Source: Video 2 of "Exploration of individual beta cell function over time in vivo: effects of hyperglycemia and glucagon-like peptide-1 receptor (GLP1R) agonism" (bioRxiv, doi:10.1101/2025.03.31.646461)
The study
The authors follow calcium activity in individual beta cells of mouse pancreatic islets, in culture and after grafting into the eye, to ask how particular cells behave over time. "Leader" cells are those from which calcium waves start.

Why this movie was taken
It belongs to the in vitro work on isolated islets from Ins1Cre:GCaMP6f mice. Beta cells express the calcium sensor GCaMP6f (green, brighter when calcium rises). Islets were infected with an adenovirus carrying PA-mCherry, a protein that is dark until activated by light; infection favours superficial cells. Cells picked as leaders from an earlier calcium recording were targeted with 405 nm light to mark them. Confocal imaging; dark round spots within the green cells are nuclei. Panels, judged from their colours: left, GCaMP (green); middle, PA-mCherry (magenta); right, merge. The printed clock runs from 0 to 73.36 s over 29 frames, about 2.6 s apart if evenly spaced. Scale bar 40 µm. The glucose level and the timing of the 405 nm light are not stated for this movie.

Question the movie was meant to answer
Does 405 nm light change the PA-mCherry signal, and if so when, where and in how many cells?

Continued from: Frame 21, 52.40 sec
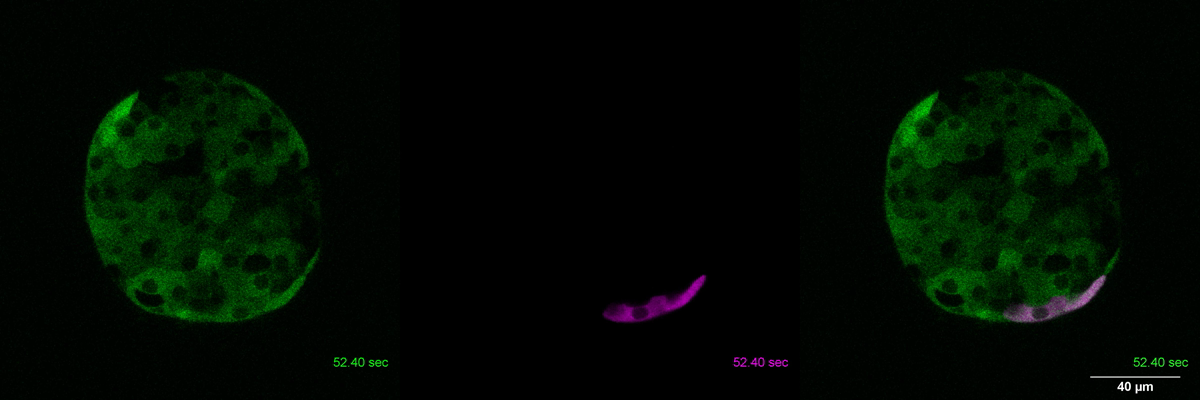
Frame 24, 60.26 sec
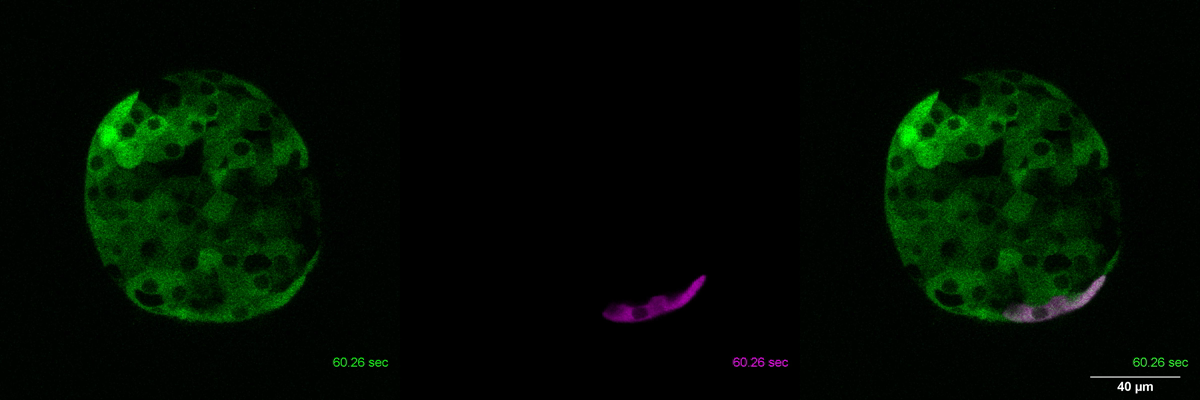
Beta cells at the initially bright edge are caught in two brief calcium bursts about 5 s apart, and the second recruits more of the tissue visible at that moment. At 55.02 s GCaMP6f brightens in the outer edge cells, the rounded cell and a cell ringing a clear nucleus, while cells across the islet at the same depth of the scan change little. By 57.64 s they are quiet. At 60.26 s the same cluster fires again, joined by neighbours reaching the large central gap and a few beyond it, including the wedge cell.

Because cells on the same scan lines are compared almost simultaneously, the first burst's restriction to one side looks real. An excitable local group may recruit others only when they are ready to fire. Cells nearer the far rim were scanned about a second later and could have fired between looks.

One cell beside the crescent-shaped gap is bright at 55.02 s while its neighbours are not, so some cells fire independently or stay active longer.

PA-mCherry stays in its strip, whose GCaMP6f rises only slightly.

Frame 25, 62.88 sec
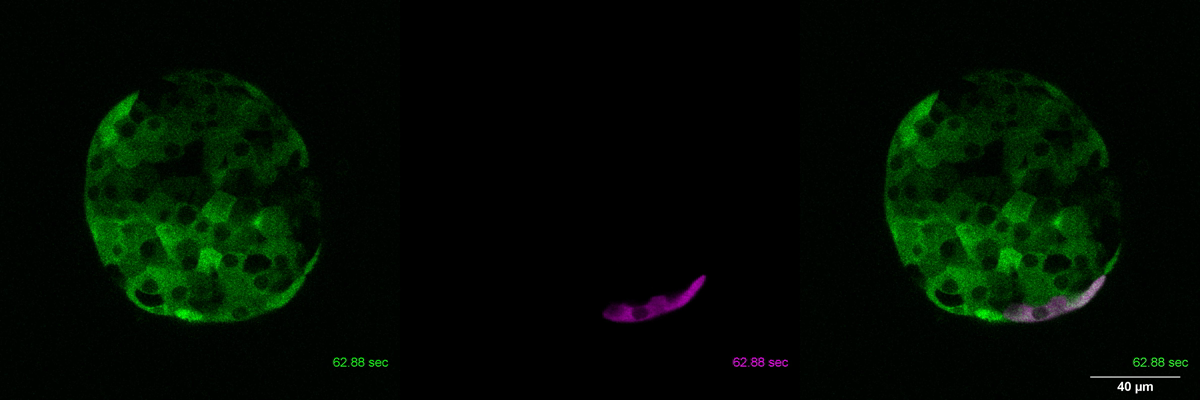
Beta cells fire a broad burst about 3 s after the edge burst, caught this time through the interior. GCaMP6f brightens along a nearly straight front across the islet, lighting both angular cells, an elongated cell between them and the rim, and a group toward one side, then declines toward the far rim. The edge cluster was scanned before this front and shows only recovery. The dim cells beyond the large central gap were also scanned too early, so the pattern cannot tell whether activity spread through them, bypassed them or began everywhere at once.

Almost the same cells were bright at 2.62, 23.58 and 39.30 s, when bursts began at nearly the same point of the scan. That repeat shows reliable responders, not a fixed path.

A small rim cell beside the PA-mCherry strip brightens sharply, whereas the marked cells rise only weakly over their recent quiet level. Both were scanned late in the burst, so the difference between them is probably real. Adjacency does not guarantee an equal response. PA-mCherry is unchanged.

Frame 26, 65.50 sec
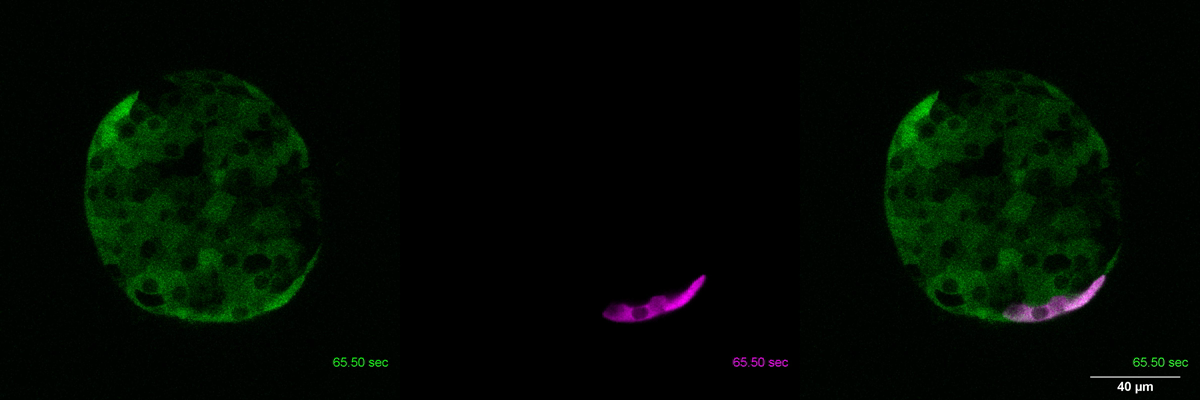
The marked cells take a third step up in PA-mCherry, again within one 2.6 s frame and in the same strip. A further 405 nm exposure has probably converted protein that the first two left dark. The three gains are similar in size, so each dose activates only part of the pool and no ceiling is yet evident. The middle gains most and the nucleus brightens again, though it stays darker than the cytoplasm. The tissue has not moved, making a focus change a weaker explanation. Even the small rim cell touching the strip stays unlabelled, though it may be uninfected or outside the light.

Meanwhile the islet is mostly quiet. GCaMP6f falls in both angular cells, the elongated cell, the group toward one side and, most steeply, that small rim cell, so its flash was brief calcium entry.

The marked strip does not fall with them. Its GCaMP6f stays about 15–20% above the quiet frame at 57.64 s, most clearly in the last lines scanned. A small calcium rise there may have just begun, or light exposure may have contributed; one frame cannot decide.

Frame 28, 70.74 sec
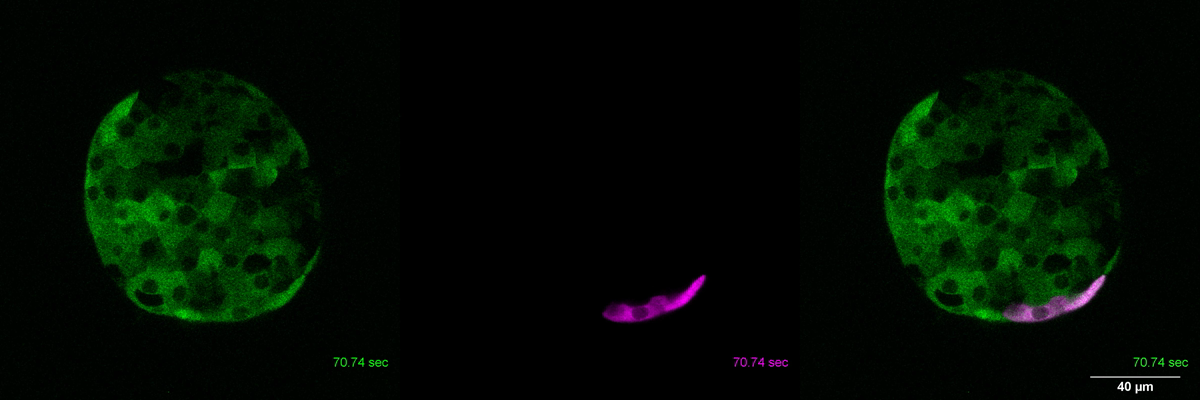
Beta cells fire another strong burst, caught from the middle of the islet. GCaMP6f rises in a patch of interior cells toward one side, the wedge cell and the angular cell nearer the centre. A cell beside the wedge is bright only along its lower border, where the signal doubles across a few scan lines. Calcium in that cell probably rose as the laser crossed it, within about a tenth of a second. The front reaches the two sides of the section within about 0.2 s of each other, so coupled cells from side to side fire nearly together.

At 68.12 s only small rises appeared, in the rounded cell, the edge cluster and the wedge cell. By 70.74 s the edge cells are lower again, but they were scanned before the burst, so no edge-to-interior spread can be inferred.

The angular cell nearer the far rim, the crescent-gap cells and the small rim cell rise too, while the marked cells gain only about a tenth. All of these were scanned late in the burst. PA-mCherry holds its third-step total and evens out along the strip.

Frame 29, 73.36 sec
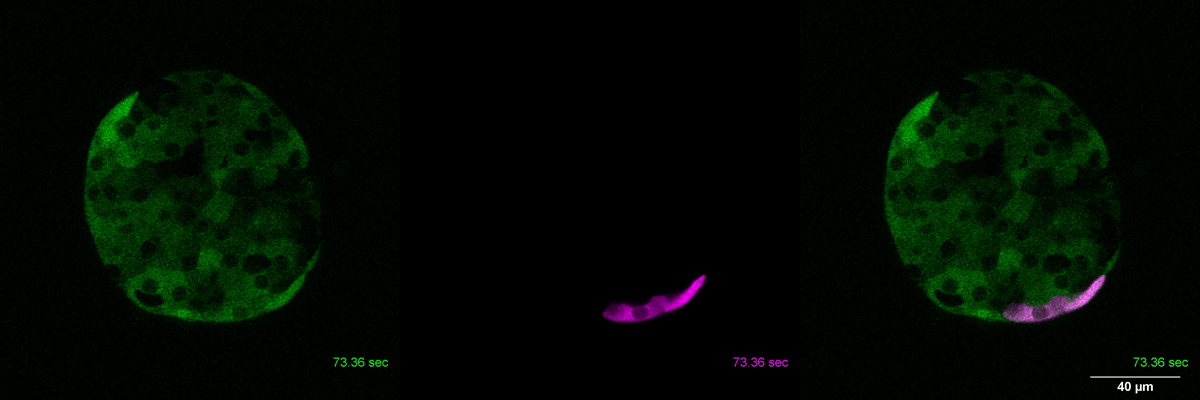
The islet rests between bursts, with calcium back near its quiet level in all regions. GCaMP6f falls steeply in the interior patch, the wedge cell and the angular cell nearer the centre. The bright lower border of the cell beside the wedge vanishes, as expected for a brief rise caught mid-scan. The initially bright edge holds its signal, so this is not general signal loss.

PA-mCherry keeps its third-step total. Across the movie, 405 nm light probably acted three times, with similar gains at 23.58, 47.16 and 65.50 s. Each gain lasted, while the label spread from the middle toward the ends of one superficial strip and entered no other cell in this plane. The strip is probably one or two cells.

The marked cells kept firing after the first exposure, clearly at 31.44 s and between 39 and 45 s. Later rises look weak, but no strong burst was scanned at the rim as it began, so silencing is not shown. Nothing here tests whether they lead: each cell is seen only once per 2.6 s scan, and their leader status rests on the earlier recording.

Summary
Beta cells in this islet fire short calcium bursts, each about half a second wide, often only 2–5 s apart. The confocal scan takes most of each 2.6 s frame, so a burst is seen only in the cells being scanned while it lasts. Bright areas start along nearly straight lines across the islet, sometimes cutting through single cells (41.92 and 70.74 s). The apparent order of edge, interior and rim is therefore probably a sampling effect, not a relay. Side-to-side onsets differ by about 0.2 s or less in the clearest bursts, consistent with gap-junction coupling, but some activity is local, as in the edge cluster at 55.02 s.

PA-mCherry was undetectable through 20.96 s, appeared in a rim strip by 23.58 s, and stepped up at 47.16 and 65.50 s. After each step it spread from the middle of the strip toward its ends while the total held. The marked cells kept firing after the first step.

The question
Yes. PA-mCherry rises from nothing at 23.58 s and again, by similar amounts, at 47.16 and 65.50 s. The signal stays in one superficial strip about 50 µm long, with no other cells marked in this plane. Free spread past the nucleus suggests a continuous cytoplasm over much of the strip, so one or two cells are likely. A scan break exactly where the strip begins supports light delivery at the first step. When and where are clear; cell number and cause are only partly answered, because the 405 nm timing is not stated, no unexposed infected cell can be identified, and infection may itself limit labelling. The movie cannot confirm that the marked cells were leaders.

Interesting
1. Most bursts look regional only because of the slow scan. In a faster recording of what looks like the same islet (supplementary video 1), about half the bursts involve more than 80% of the section and about a sixth less than 30%, with no consistent edge-to-rim lag. Confidence in the scan effect is high. Islet waves have been measured at about 80 µm/s in slices [PMC3554663], close to the scan's own speed, so a wave along the scan could hide here. Faster or line-reversed scanning would test this.

2. Resting GCaMP6f falls about 20% in every region at the first photoactivation, but not at the second or third. Confidence in the fall is high, in its cause low: lost sensor fluorescence, a changed setting and lower calcium all remain possible, though uniformity disfavours the last. An islet without PA-mCherry given the same light would help.

3. The strip may be two cells. Its brighter tapered end meets a dimmer nucleated part, and a recording 24 h later (supplementary video 3), apparently of this islet, shows two abutting labelled areas with a sharp border. Confidence is moderate. Membrane and insulin markers with z-stacks, or bleaching one end, would settle it.

